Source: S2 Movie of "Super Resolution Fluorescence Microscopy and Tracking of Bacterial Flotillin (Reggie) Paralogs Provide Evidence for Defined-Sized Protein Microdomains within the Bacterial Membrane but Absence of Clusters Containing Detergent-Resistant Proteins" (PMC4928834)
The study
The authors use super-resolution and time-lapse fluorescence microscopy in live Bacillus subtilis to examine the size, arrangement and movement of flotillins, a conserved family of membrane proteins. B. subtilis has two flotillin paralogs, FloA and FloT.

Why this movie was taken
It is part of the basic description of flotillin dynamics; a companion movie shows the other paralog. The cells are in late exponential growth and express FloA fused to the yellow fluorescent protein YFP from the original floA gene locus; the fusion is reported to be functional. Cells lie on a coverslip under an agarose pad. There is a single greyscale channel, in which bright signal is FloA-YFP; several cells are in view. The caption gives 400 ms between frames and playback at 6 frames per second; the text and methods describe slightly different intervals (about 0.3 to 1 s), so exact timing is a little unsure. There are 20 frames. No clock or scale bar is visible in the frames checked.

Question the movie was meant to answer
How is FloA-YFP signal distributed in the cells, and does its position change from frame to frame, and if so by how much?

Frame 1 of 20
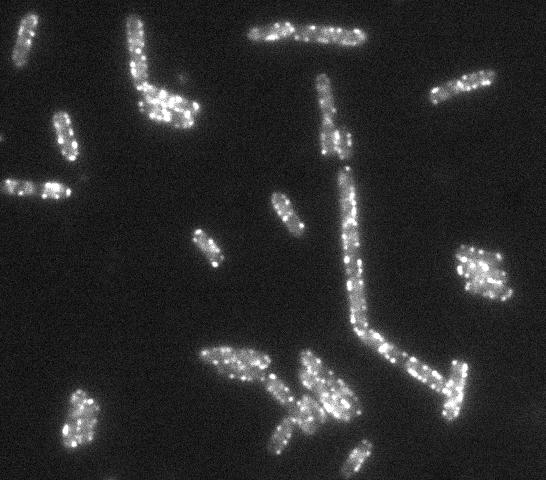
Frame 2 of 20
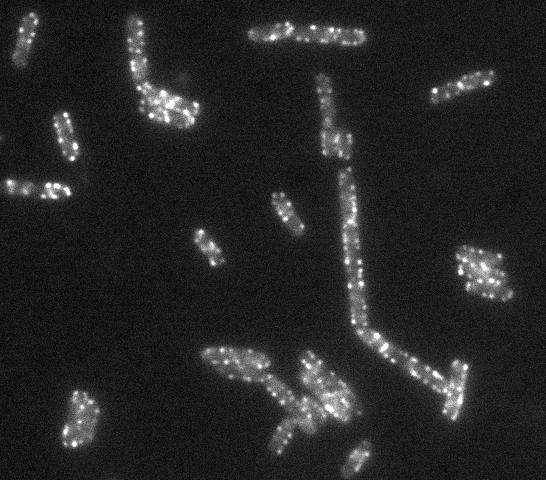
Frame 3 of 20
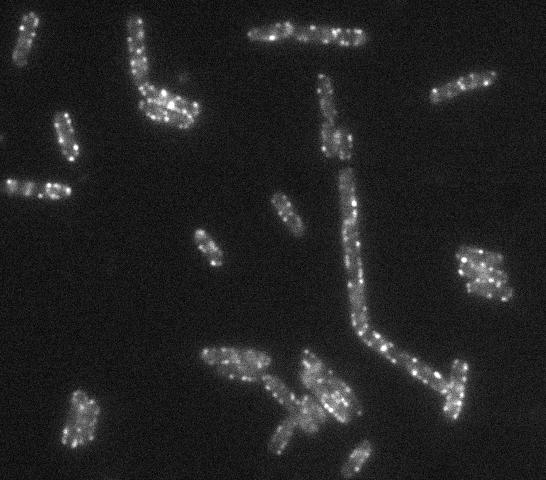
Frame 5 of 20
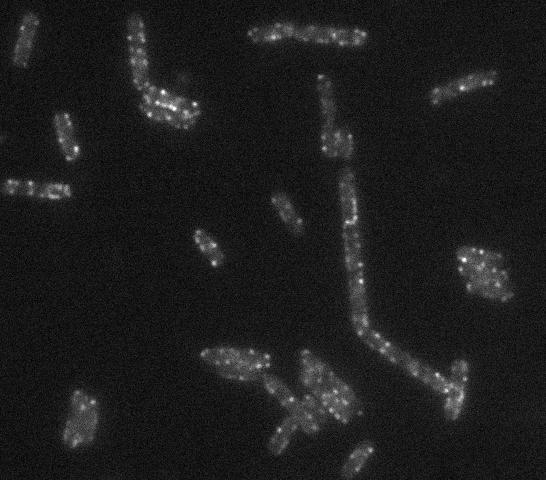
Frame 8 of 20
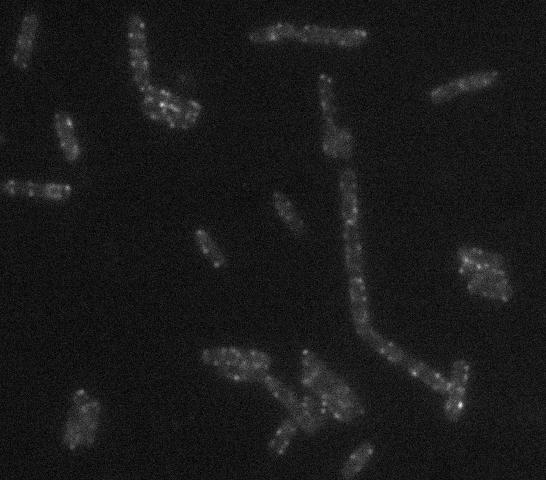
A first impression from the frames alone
The long-held FloA site appears to lie at a cell boundary, not on plain sidewall. Seen: the site that the notes call a sidewall site lies level with an apparent change between chain segments. In frames 1 to 4, foci sit on both opposite sidewalls at about this axial level. In frames 7 to 10, the haze is dimmer above this level and brighter below it, with the held focus on the dividing line; in frame 10 the stretch above is almost empty. Signal is present there through frame 14, is lost in frame 15, and returns close by in frames 19 and 20. Established: at a septum, the sidewall meets the cross-membrane, with distinct curvature and wall-synthesis machinery. Inference: FloA may be slowed or repeatedly caught where sidewall meets septum or a forming division site. This would give the unexplained confinement a cellular address. Alternatives are one large, slow oligomer, more membrane in depth at a junction, or a difference in focus that only looks like a boundary.

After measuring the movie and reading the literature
Long-lived FloA spot may mark a cell junction
One fluorescent FloA spot that stays in place in a chain of bacteria sits beside what may be the join between two cells, but other spots persist equally long away from any visible join, so the movie does not show that joins hold the protein.

Flotillins are membrane proteins that form small moving assemblies in Bacillus subtilis. The first reader noticed a FloA spot that stays on the inner sidewall of a long chain, proposed that it lies at a cell boundary, and suggested that FloA is caught there. The decisive tests, a membrane or division marker and dwell times at identified septa, cannot be run here, and the substitutes that could be run did not support trapping.

What is seen is one site in one movie. The signal stays within y 279.3-280.7 from frame 3 to 14, collapses in frame 15, and returns about 2 pixels away in frames 19-20. It may not be one object: it dims and broadens, then nearly doubles at frame 10 despite bleaching, when similarity across the whole field also drops.

A boundary is inferred, at about 0.6. Just above the spot is the dimmest part of this stretch in every subset of frames 1-14, with the spot's side excluded, though not in frames 15-20. The outline narrows there at a fixed threshold but only weakly at a relative one. The site is 58 and 52 pixels from a bright cross-band and the bend, and 7 isolated cells are 41-70 pixels long. Against this, the reader's broad haze step is unexceptional, dim gaps are common (15 in four chain segments, one deeper), and the clearest cross-band is bright with no dim gap beside it. A FloA-poor patch remains possible.

Trapping is not supported. Forty-eight sites are occupied in 12 or more frames, including one 18 pixels further down this chain with no boundary identified. In isolated cells 6 of 12 long-held sites are polar against 38% of all detections, p 0.28. Three of 10 long-held chain sites lie near the three strongest gaps, no clear excess. The held track is no tighter than the median of 32 long tracks. One feature fits a junction: the spot spread more across than along the cell (1.14 against 0.51 pixels), the reverse of FloA's average in Fig 5G, but this is a single trend. FloT, known to be slower, scored as more held with the same tracker. S6 and S11 gave no usable test.

The source paper already reports flotillins at division sites and a static minority of FloA. The nearest paper, PMC3551649, found 26% of FloT foci at septal or polar membrane and attributes mid-cell presence to random movement. What remains new is one long-held FloA site beside an unverified junction.

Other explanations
1. Slow or large FloA assembly that happens to lie near a junction: the paper reports a static minority of FloA; 48 sites are long-held. About 0.5; compatible with a real boundary. Assembly size not measured. 
2. Several foci exchanging at one site: amplitude rises 76 to 143 at frame 10 despite bleaching, then is lost and regained in 15-20. About 0.4; not exclusive. Field-wide frame correlation also falls from 0.71 to 0.56 at frame 10, so a timing gap or focus change may contribute. 
3. No boundary; chance FloA-poor patch or stable focus difference: about 0.4, raised because dim gaps are common. 
4. More membrane in depth at a septum: fits the bright band at y 222 better than y 280, where the line just above is dim. About 0.15. 
5. Drift or saturation: below 0.05; drift corrected and frames 6-20 have no saturated pixels.

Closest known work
Nearest: PMC3551649 (opened): 26% of 184 FloT-YFP foci at septal/polar membrane, and the authors say random movement would often place FloT at mid cell. Same: a B. subtilis flotillin at division membrane. Differs: FloT, no dwell time. 
PMC4928834 (source; passages and figures opened): same movie; flotillins at division sites and a static FloA minority, not linked. 
PMC7360373 (passages opened): flotillin loss shifts wall synthesis and lipid dyes to septa; no FloA dwell in passages read. 
PMC4409396 (passages opened): FloA associates with wall/division-related proteins; no septal dwell in passages read. 
PMC8581546, PMC5718613, PMC4312047: search openings only. 
Left as new: one long-held FloA site beside an unverified junction.

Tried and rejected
Broad haze step: present, unexceptional. Relative-threshold waist: weak, biased. Gap in frames 15-20: absent. Gap uniqueness: 15 minima in four segments, one deeper. Gap-to-held-site association: 3 of 10 near the three strongest gaps; conversely all three have a held site within 5-9 px, but the thresholds were chosen after seeing the list, so not counted as support. Polar enrichment: 6 of 12 against 38%, p 0.28, underpowered. Confinement: held track rank 0.5 of 32. Tracker check: 52% of FloT first-frame tracks last 10 or more frames against 6% for FloA, so holding is detectable, although focus density and brightness differ. S6/S11: viewed only, no usable junction test.

